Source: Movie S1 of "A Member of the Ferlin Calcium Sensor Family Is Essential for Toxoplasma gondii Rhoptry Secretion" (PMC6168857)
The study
The authors ask what TgFER2, a protein related to ferlin calcium sensors, does in the tachyzoite stage. In the FER2-cKD line its promoter is replaced by one that anhydrous tetracycline (ATc) turns off: −ATc parasites make TgFER2, +ATc parasites are depleted of it.

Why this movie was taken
To watch individual live parasites interacting with host cells. It combines 12 clips in 3 rows of 4: the top row is −ATc, the two lower rows are +ATc. Imaging is label-free transmitted light, with no fluorescent marker. According to the methods, parasites were grown 96 h ± ATc, added to a confluent human foreskin fibroblast layer and filmed at 37°C with a 63× objective at 1-s intervals. Each panel has its own clock (about 0 to 1 min 29 s); clips differ in length, so some clocks stop earlier. White arrows are not explained in the caption; they probably mark where the followed parasite meets the host cell, and the clips were aligned on that encounter. No scale bar.

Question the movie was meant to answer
How do parasites with and without TgFER2 move and behave when they meet a host cell, and does this differ between the two conditions?

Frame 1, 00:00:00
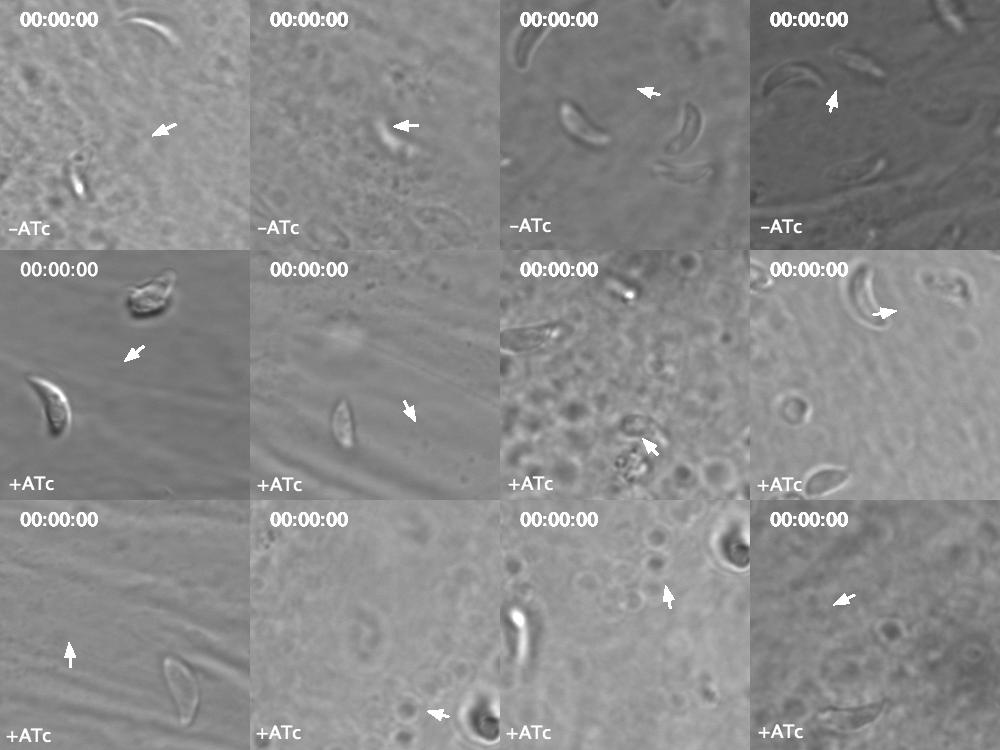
Toxoplasma tachyzoites, crescent-shaped cells with a secretory apical end, are lying on or just above a fibroblast layer, so thin and flat that it appears mostly as faint fibres and granules. From other work, a tachyzoite glides by releasing microneme adhesins in response to calcium and pulling them rearward with its cortical actin-myosin motor. On a suitable host cell, its rhoptries then inject RON proteins into the host membrane, AMA1 on the parasite binds RON2, and the parasite squeezes through this ring-like moving junction, typically within about half a minute.

Ferlins are C2-domain proteins linked to calcium-regulated membrane fusion, so TgFER2 could act at either secretion step. If micronemes need it, depleted parasites should glide and attach poorly; if it acts later, for example on rhoptries, they should reach the host cell but fail to enter.

Parasites in both conditions still have the elongated or crescent form, so 96 h of depletion has not grossly disrupted the cortical cytoskeleton. Most marked sites are still bare host surface, while in a few clips of either condition a parasite already lies at or beside the arrow. No parasite shows a clear entry constriction, and one frame cannot tell which are moving.

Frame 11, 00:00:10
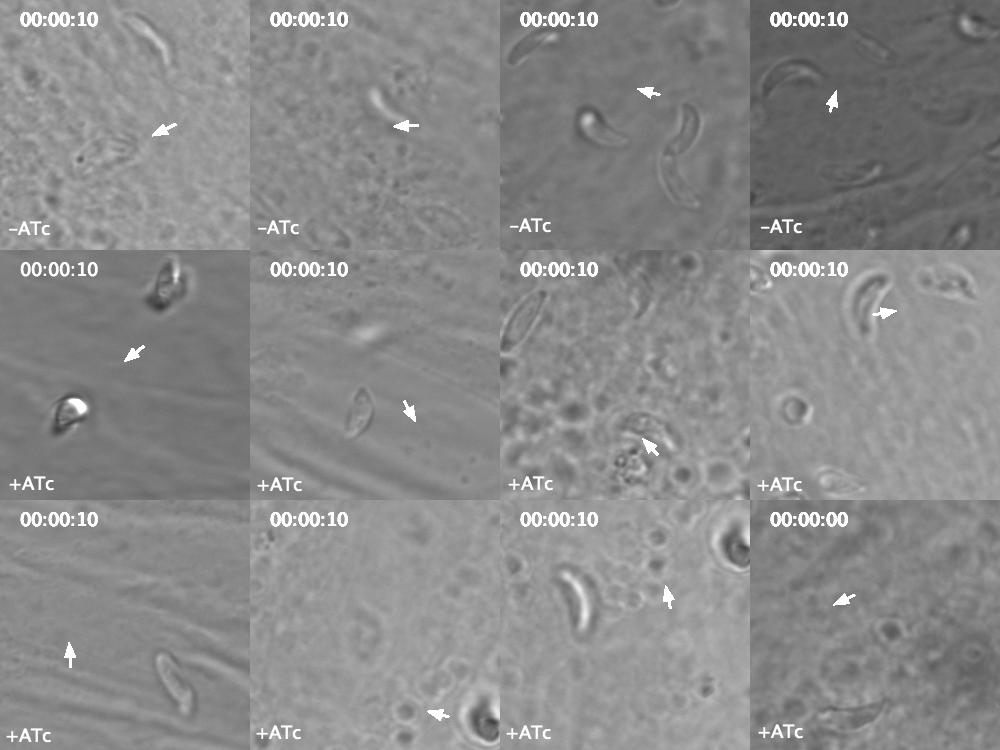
Parasites in both conditions are actively bending, pivoting and repositioning, so depletion of TgFER2 has not abolished motility. In one −ATc clip, a parasite that stood nearly end-on has laid itself flat by about 5 s, and its body now reaches toward the marked site. Among +ATc parasites, one straightens, flexes, and then rears up until it is seen almost end-on. Another turns about its long axis with little displacement, and a third travels roughly one body length toward its arrow while changing orientation.

In other work, such twirling, upright posture and forward gliding depend on the actin-myosin motor coupled to secreted micronemal adhesins. Directional travel by a depleted parasite therefore argues against a complete block of microneme secretion, although medium flow could contribute and a partial defect remains possible.

No parasite is visibly squeezing through an entry constriction, so the invasion step is still untested. The last +ATc clip is held at time zero, so its stillness says nothing about motility.

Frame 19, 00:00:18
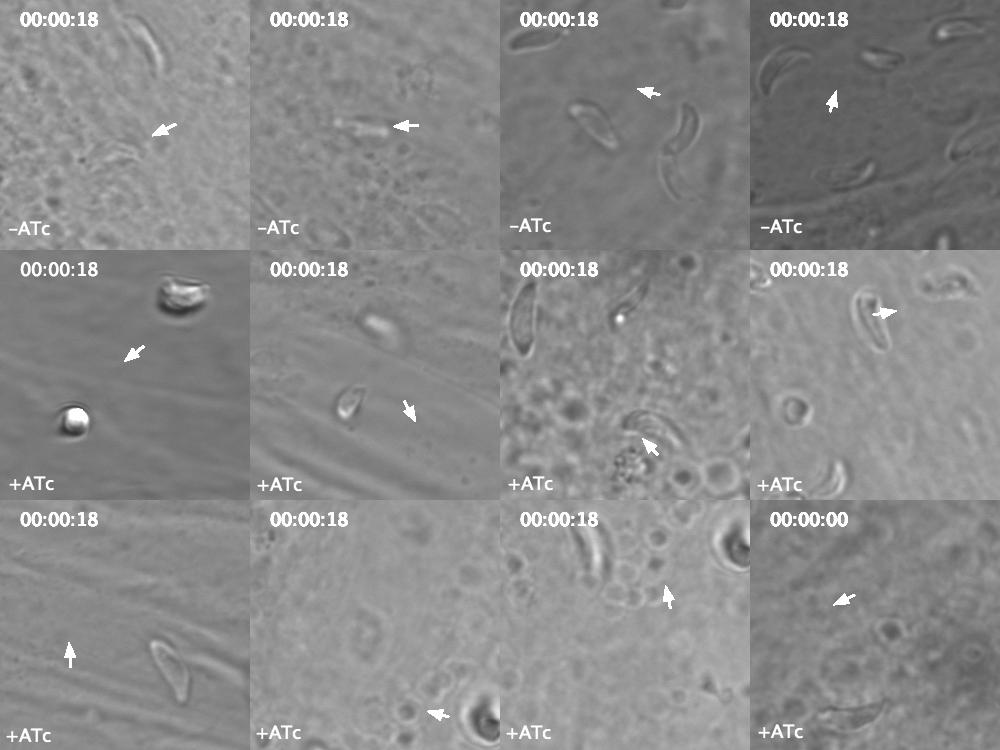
TgFER2-depleted parasites still flex, rear up and travel, which weakens the idea that depletion simply shuts off the motility machinery. One +ATc parasite advances steadily by most of a body length over these 8 s, as expected for gliding on secreted adhesins. Another bends into a tighter crescent, then lifts one end at about 17 s, while the one that reared up earlier is now almost fully end-on. A third straightens beside its arrow with little displacement.

Among −ATc parasites, one near the marked site swings round, reaches the arrow at about 14 s and slides on past it, now thin and stretched along the host surface. This may be the start of entry, since attachment at the apical end precedes junction formation, but its uneven outline is too faint to call a constriction. Another −ATc parasite lowers its raised end and lies flat by about 13 s. Both groups therefore share these pre-invasion movements, and penetration remains unproven in either.

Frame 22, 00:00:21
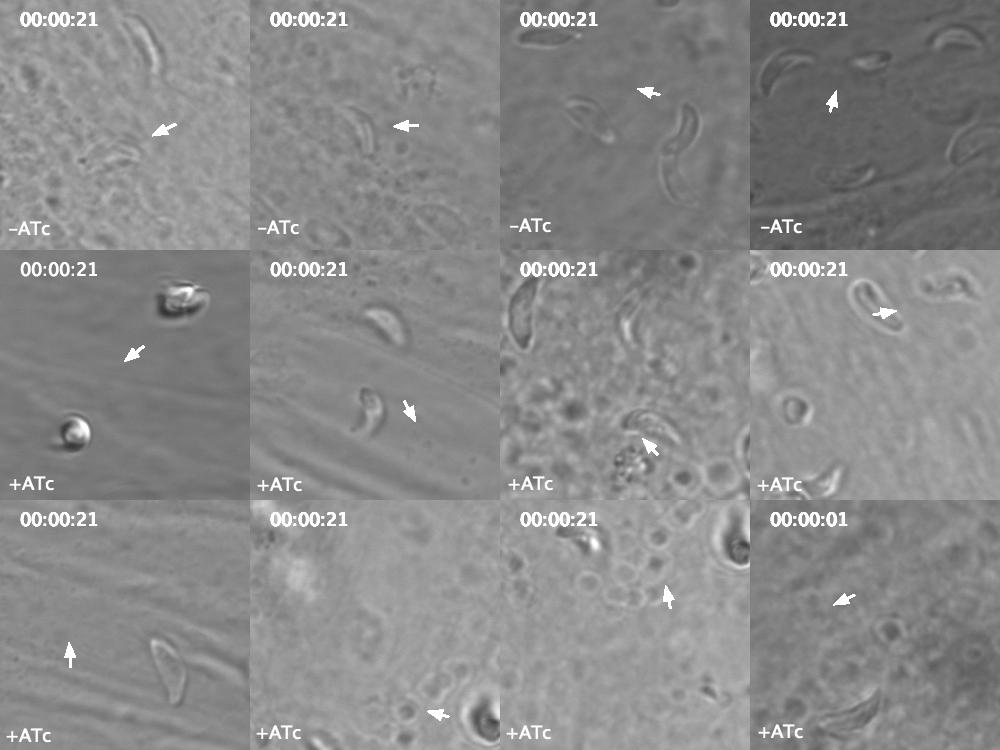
A −ATc parasite is most likely still gliding over its host cell rather than entering it. The body that looked thin and stretched beside the arrow at 18 s relaxes within a second or two into a full crescent and swings roughly a quarter turn. Its outline keeps its full length, and no part of it narrows at a fixed point or disappears there, as passage through a moving junction would require. Rolling about its long axis while pivoting on an attached end would explain the change, and its faintness fits a thin cell lying flat at the level of the host surface.

The +ATc parasites remain equally vigorous. One unfolds from a foreshortened form, lengthens and curls into a hook by 21 s, well short of its arrow. Another tips up from lying flat until nearly end-on, and the one beside its arrow swings an end around without penetrating. The last +ATc clip has now started, and its parasite flexes within a second. Flexing and reorientation therefore persist without normal TgFER2 levels, but entry remains untested for most of these parasites.

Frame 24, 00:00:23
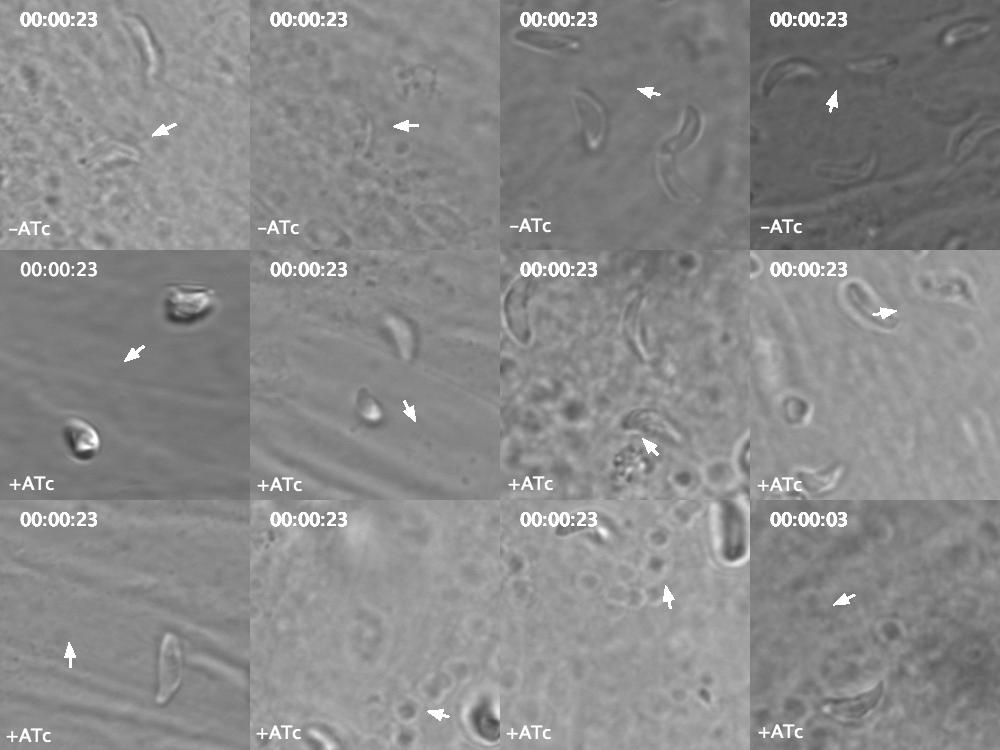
TgFER2-depleted parasites keep cycling between lying flat and standing up, so the motor and its surface attachments can still reposition them in seconds. The +ATc parasite that had curled into a hook shortens to a compact teardrop by 22 s, probably rearing up on one end. In another +ATc clip a nearly end-on parasite tips partway down, and elsewhere one swings its body more upright with little displacement.

Parasites with TgFER2 make similar moves. One unfolds from a foreshortened form to full length, and another, close to its arrow, becomes slender as it turns. A faint −ATc crescent just past its arrow narrows to a thin arc within 2 s. Rolling about its long axis or a shift out of focus would explain this; a twist after entry is possible, but the fading does not confirm internalization.

The +ATc parasite already beside its arrow barely moves, and no entry constriction is visible in either condition, so reorientation does not yet distinguish them.

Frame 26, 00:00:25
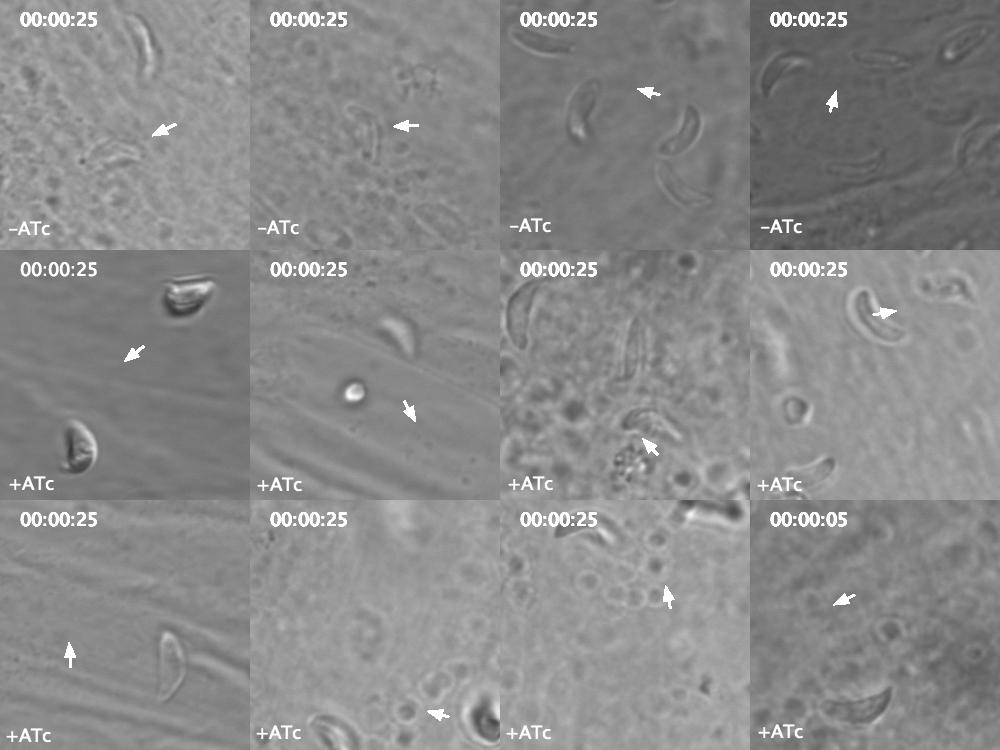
TgFER2-depleted parasites can still glide toward a host contact as well as pivot, which adds weight against a complete block of adhesin secretion. In one +ATc clip a crescent straightens at 24 s and advances about a third of its length toward the marked site, where another parasite already lies. In another, a parasite slides in from the edge toward its arrow. The teardrop-shaped +ATc parasite is now a compact bright disc, supporting the earlier reading that it was rearing up. Another +ATc parasite goes the other way, tipping from a rounded form back into a half-moon.

Among −ATc parasites, the faint arc just past its arrow broadens back into a crescent by 24 s. The narrowing was therefore probably reversible rolling or a focus change, not progressive internalization. Another −ATc parasite reverses its visible curvature within 2 s, as expected if it rolls about its long axis.

No entry constriction appears in either condition, so these frames still do not test penetration.

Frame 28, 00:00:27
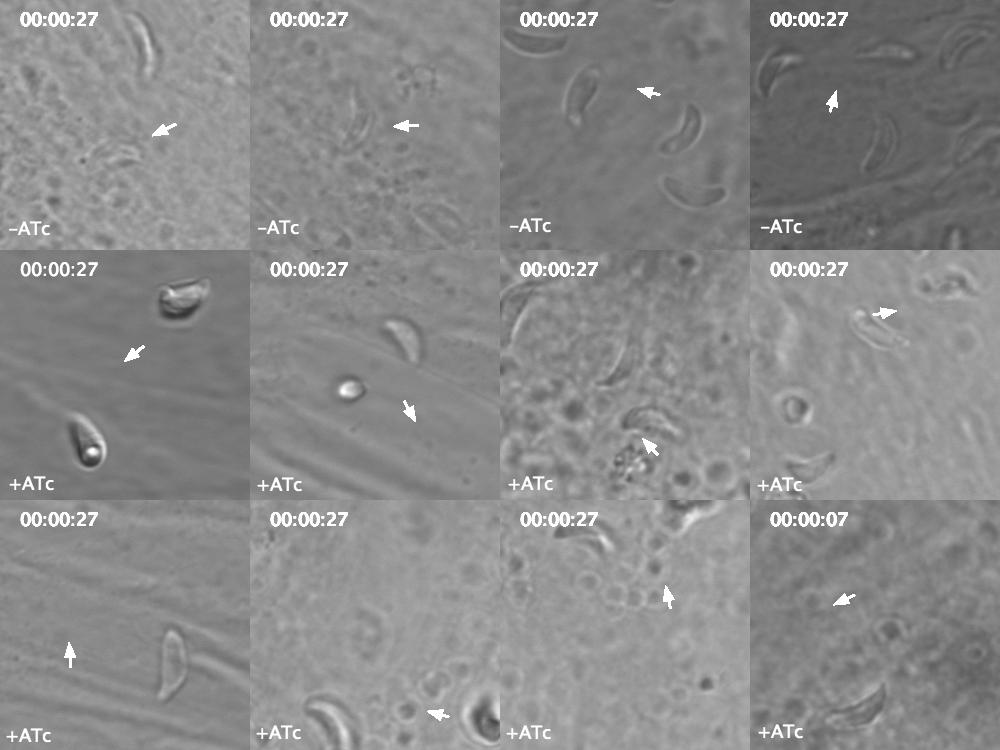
Parasites of both conditions keep reorienting in place, with large turns completed within a second or two, so the fast component of motility still does not separate them. One −ATc parasite, faint and lying along the host surface until 26 s, is rotated by roughly a quarter turn at 27 s. Another −ATc parasite swings sideways into a shallow crescent. The faint arc past its arrow thins again, which fits repeated rolling or focus change better than progressive entry.

Among TgFER2-depleted parasites, the half-moon becomes a teardrop with one bright end, probably lifting that end, while the upright disc begins to tip over. One slides further into view, so some translation continues. The +ATc parasite at its arrow straightens and looks shorter and fainter by 27 s. Partial entry could shorten a visible body, but no constriction appears, so rolling or tilting is likelier. The other +ATc parasite already at its arrow stays still, which fits stable attachment without penetration but does not yet show failed invasion.

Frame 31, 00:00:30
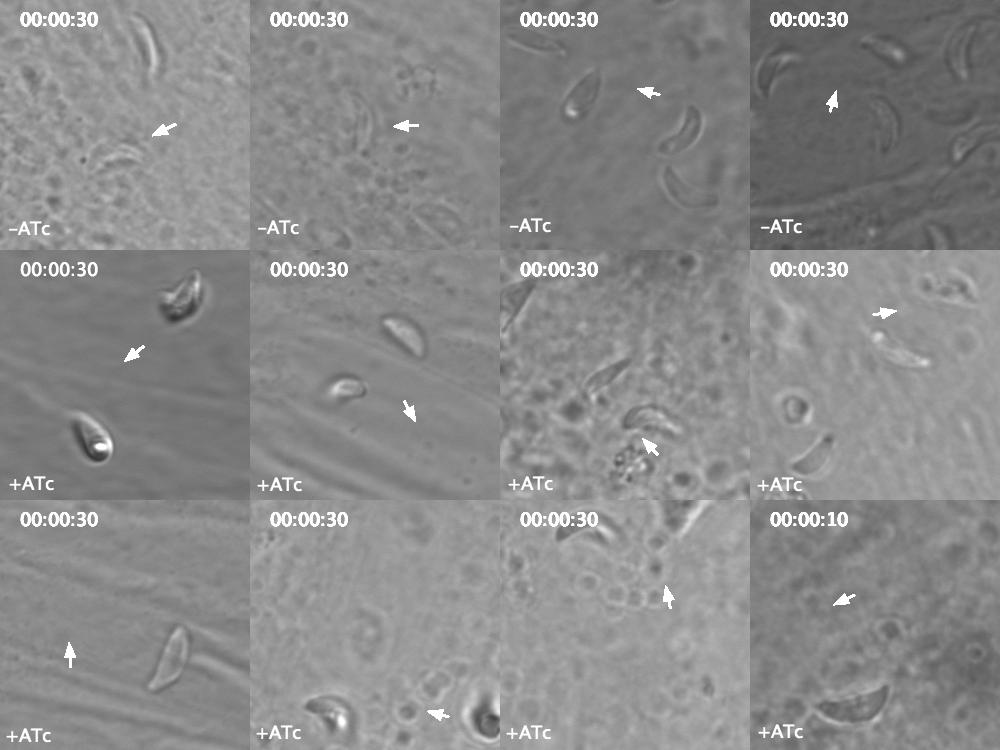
TgFER2-depleted parasites can still translate, bend and pivot within the same few seconds. The +ATc parasite beside its arrow, which had looked shortened at 27 s, slides about half a body length along its own axis by 30 s, curving and then straightening with its whole outline outside any entry ring. That weakens the partial-entry reading in my last note and fits a glide on secreted adhesins, although drift is possible. A neighbour in that clip swings upright within a second, another +ATc crescent shortens with one bright end, probably rearing up, and the upright disc tips down into a short bean.

−ATc parasites behave alike: one turns sharply at 30 s, and another brightens at one end as if lifting it. The two faint −ATc crescents near their arrows stay put, both at full length, so they are probably resting on the host surface rather than inside. The motionless +ATc parasite remains at its arrow, still without a visible constriction.

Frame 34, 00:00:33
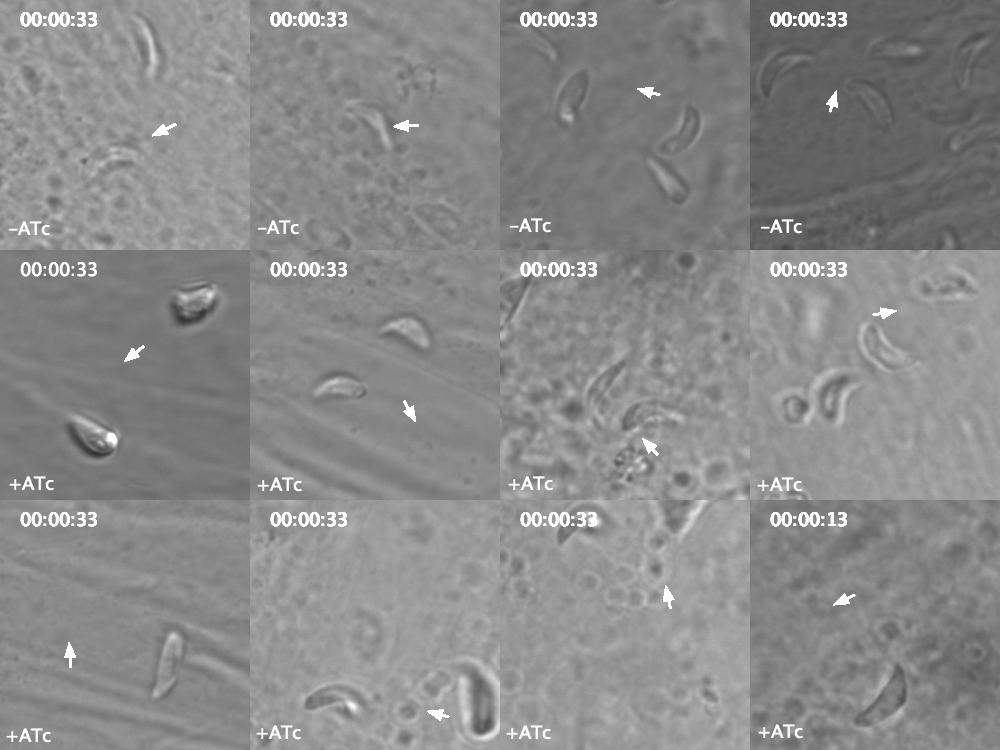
TgFER2-depleted parasites still travel as well as pivot: in one +ATc clip, a parasite moves about a body length in 3 s, passing through teardrop and hooked outlines as its neighbour swings one end close to the marked site. That fits helical gliding, which in other work combines forward travel with rolling, although drift may add to it. Elsewhere, a +ATc parasite that had tipped into a short bean rears up almost end-on at 31-32 s, then drops flat into a full crescent by 33 s.

Two −ATc parasites are approaching their arrows. One advances sharply between 32 and 33 s, bringing an end close to the mark. The other, a faint crescent, sharpens and bends so that one narrow end meets its arrow, so it may now be engaging the host from outside. Its bend could be early penetration, but no clear ring constriction separates that from pivoting. The +ATc parasite resting at its arrow remains still.

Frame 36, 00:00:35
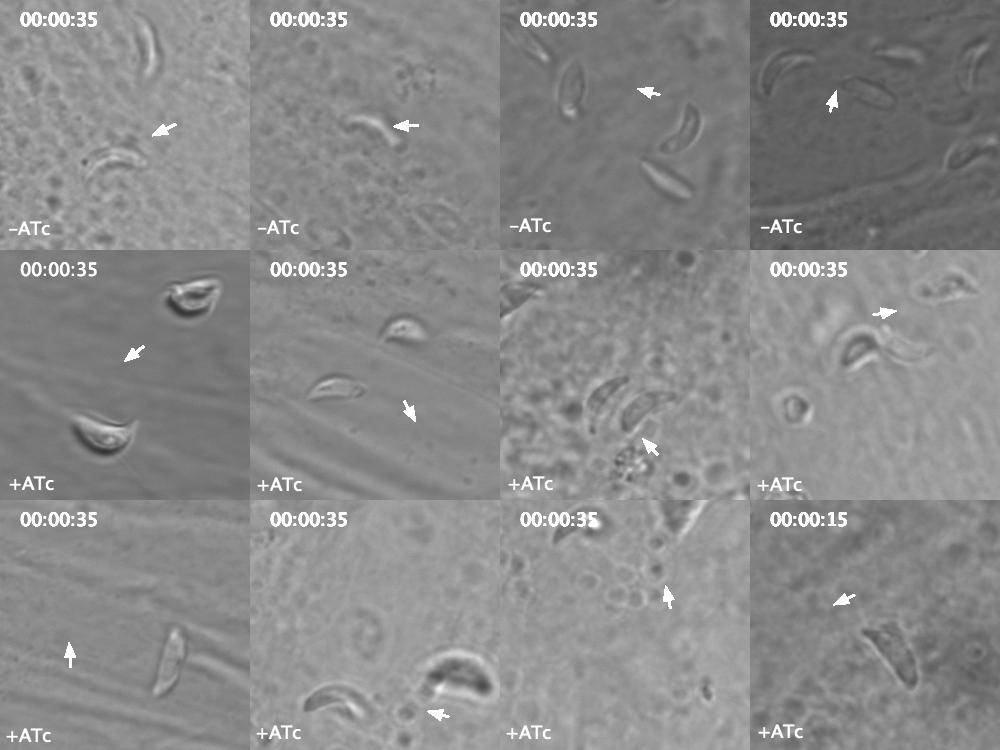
Two −ATc parasites are probably engaging the host through one end, the step that should precede junction formation. At its arrow, one keeps a narrow end at the contact while the rest of its body swings into a thin, kinked arc. That supports my last note's engagement reading, and the kink could be the start of entry, but rolling would also bend the outline and no ring is resolved. Another turns so that a slender tip reaches its arrow.

TgFER2-depleted parasites also close on their targets. One shortens to a rounded outline at 34 s, then lands as a crescent about a body length further on, beside its neighbour. That corkscrew-like progress strengthens the case for helical gliding, and so for some retained adhesin secretion. In the late-starting clip, a parasite pivots while advancing about half a length, its end now toward the arrow, and elsewhere an out-of-focus parasite swings a quarter turn to lie beside its arrow. None visibly penetrates, so approach survives depletion, but entry remains undecided.

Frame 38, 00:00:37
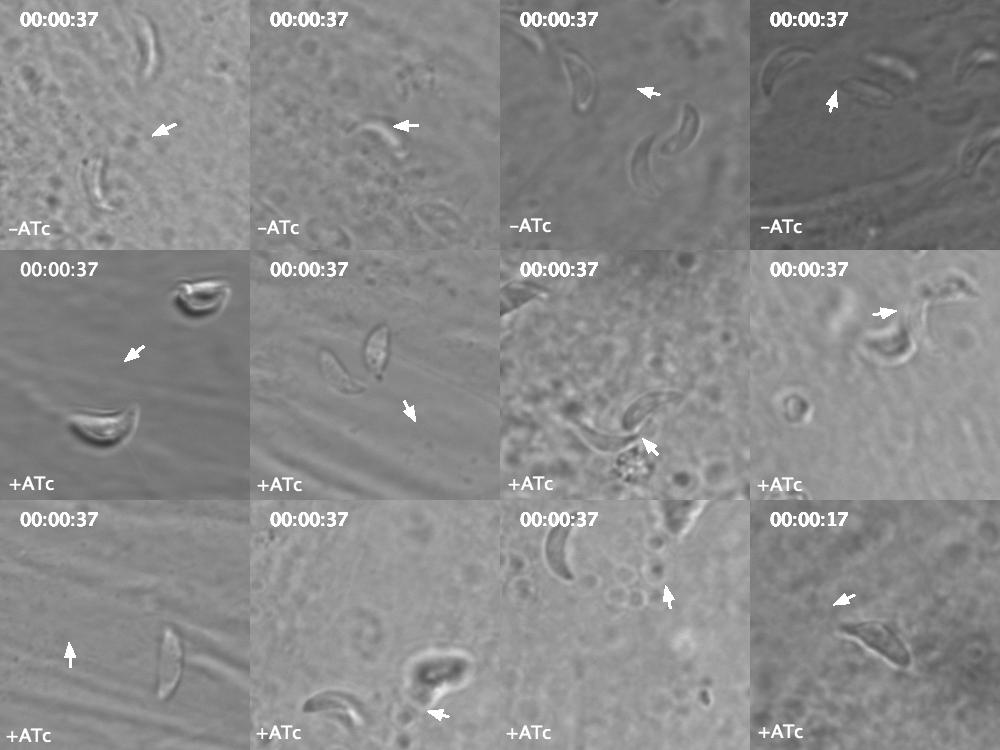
Several TgFER2-depleted parasites are now closing on their marked host sites at once, so gliding and end-on approach clearly persist under depletion. The clearest +ATc parasite leaves its resting neighbour's side, curves round and stretches flat, bringing a narrow end to the arrow after roughly half a body length in 2 s. Such a fast, curved path fits circular gliding, which in other work depends on secreted micronemal adhesins. Another slides fully into view as a crescent, and the late-starting one rotates so that its tapered end nearly meets its arrow. If that end is apical, depleted parasites can orient for attachment, but these frames do not show whether rhoptry discharge follows.

Among −ATc parasites, the kinked one stays at its contact, its leading part thinner and fainter. Early entry remains plausible, though no ring is resolved. Another that had an end near its arrow pivots away within 2 s, so that approach did not become firm attachment.

